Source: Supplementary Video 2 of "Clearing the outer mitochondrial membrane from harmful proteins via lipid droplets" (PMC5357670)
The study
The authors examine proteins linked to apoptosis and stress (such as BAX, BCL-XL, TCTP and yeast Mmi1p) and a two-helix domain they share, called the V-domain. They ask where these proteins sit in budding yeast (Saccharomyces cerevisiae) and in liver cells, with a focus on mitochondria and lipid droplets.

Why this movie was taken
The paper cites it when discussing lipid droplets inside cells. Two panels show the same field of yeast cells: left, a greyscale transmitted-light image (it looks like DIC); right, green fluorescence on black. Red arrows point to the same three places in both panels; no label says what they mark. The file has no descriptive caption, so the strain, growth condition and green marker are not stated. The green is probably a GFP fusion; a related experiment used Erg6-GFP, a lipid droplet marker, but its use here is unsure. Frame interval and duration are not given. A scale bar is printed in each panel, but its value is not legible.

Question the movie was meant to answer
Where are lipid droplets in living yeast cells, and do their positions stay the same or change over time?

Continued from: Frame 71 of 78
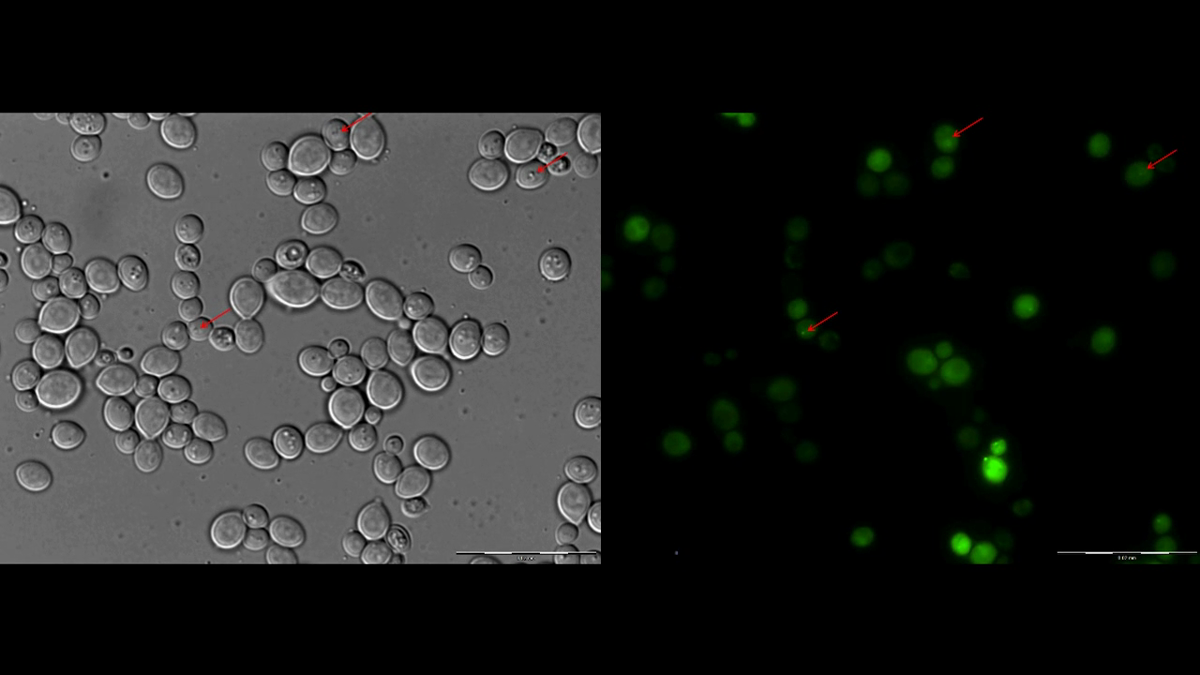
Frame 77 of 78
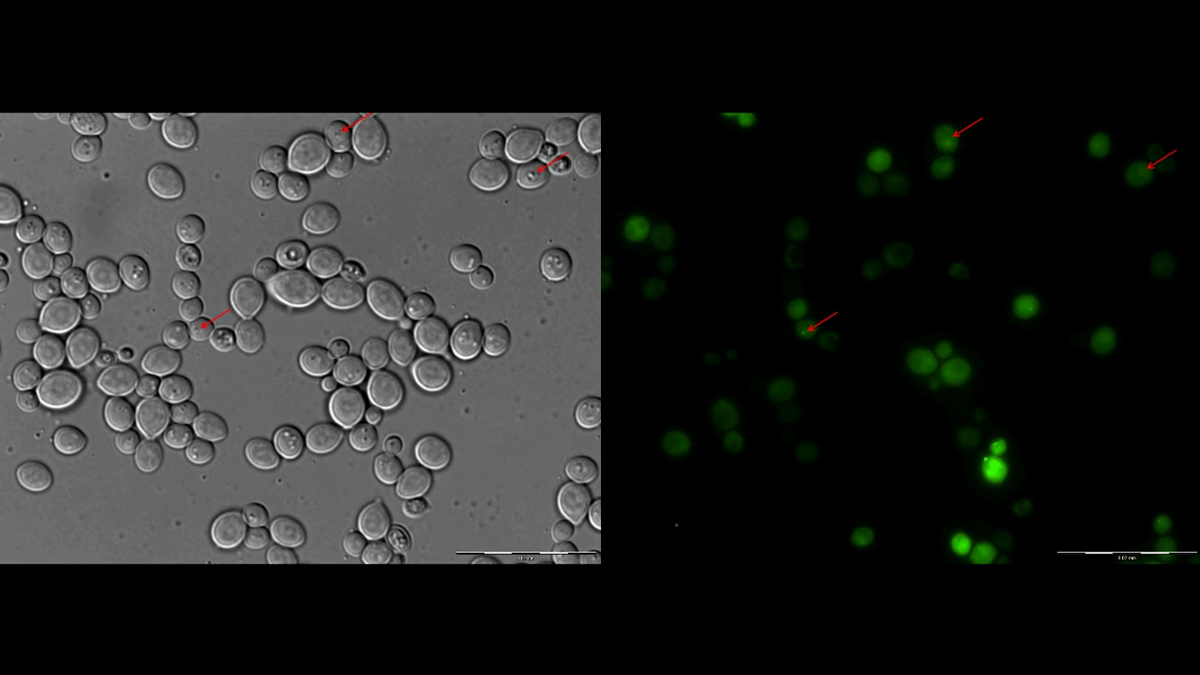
No cell does anything new here. The transmitted-light sequence is held again and then restarts a second time. At the restart, the pair near the upper arrowed cell reappears apart from the oval cell below, and the horseshoe cell's central body, the far-end granules and the lone cell near the lower left all return together to the arrangement of the first restart. Random granule motion and cell drift would not all be expected to return at one instant, so the apparent swing, and the change in the pair's granules that goes with it, belong to the replay and not to the cells.

The marker does not restart. Its signal now stays almost steady at about three quarters of its starting level, which fits bleaching earlier in its own time-lapse with few new images added here. The puncta in the central arrowed cell and at the edge of the brightest cell are still in their original places within the cells, and no bud visibly enlarges.

The fluorescence supports confinement of most marker-bearing structures. Because it was not recorded in step with the transmitted light, it cannot establish which refractile granules are lipid droplets.

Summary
Budding yeast store neutral lipid in droplets made from the ER. Droplets can be held by organelle contacts or jostle in the cytoplasm. Here the cells neither grow nor bud visibly, and most refractile granules keep to one small part of their cell. The exception is a body in the horseshoe cell, which wanders within a space about 1 µm across or less and changes form (frames 1-29), probably a loose vacuolar particle.

The transmitted-light panel shows one short recording more than once: it is held over frames 29-36, restarts at frame 37, is held again over frames 71-76 and restarts at frame 77. In that recording, two cells near the upper arrowed cell creep about 2 µm and touch the oval cell below (frame 24, replayed at frame 65). They never swing back. A lone cell at the lower left creeps about 0.8 µm in a different direction, so rolling or local flow is likelier than cell separation.

The marker is mostly diffuse with a few puncta. It is nearly unchanged to frame 37, then fades by about a quarter in nearly all cells together, probably from bleaching. It does not restart with the transmitted light and was probably recorded separately.

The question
The movie answers this only partly. Most candidate droplets keep their positions. The bright granule in the arrowed cell beside the small dark, grainy cells stays within about 0.15 µm (frames 1-29), and granules at the arc's far end show only small rearrangements (frame 29). The marker's puncta in the central arrowed cell and at the edge of the brightest cell also hold their places (frames 37-77), while one punctum in the brightest cell's small neighbour loses much of its contrast (frames 56-63), probably by leaving focus. There is no clear directed transport.

Which structures are lipid droplets remains unproven, because the marker is unnamed and the panels are not synchronous. Without a frame interval, speeds and persistence times cannot be measured, and the replays add no independent evidence.

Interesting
First, the horseshoe cell's mobile body may be a particle dancing in the vacuole, perhaps polyphosphate or material delivered by autophagy. A droplet taken in by lipophagy is another possibility: in starved yeast, droplets can enter the vacuole (PMC11062380). I am moderately confident the body is confined, less so that it is vacuolar. Staining the vacuolar membrane with FM4-64 and neutral lipid with a spectrally separate dye, then tracking in three dimensions, would test this.

Second, marker level varies greatly between neighbouring cells. The variation is clear; its cause is not. Uneven plasmid copy number, cell age or physiological state could explain it. Comparing a genomically integrated fusion with a plasmid-borne one, alongside a constitutive second reporter, would separate these. It would also show whether puncta depend on expression level.

Third, the small dark, grainy cells, such as the one beside the central arrowed cell, have little marker signal, and their internal speckle stays almost frozen while the horseshoe cell's body roams. They may be dead, or dormant with a solid-like cytoplasm, as reported for energy-depleted yeast (PMC4850707). The immobility is clear; my confidence in its cause is low. Propidium iodide, an intracellular pH sensor and regrowth of individual cells would separate death from dormancy.

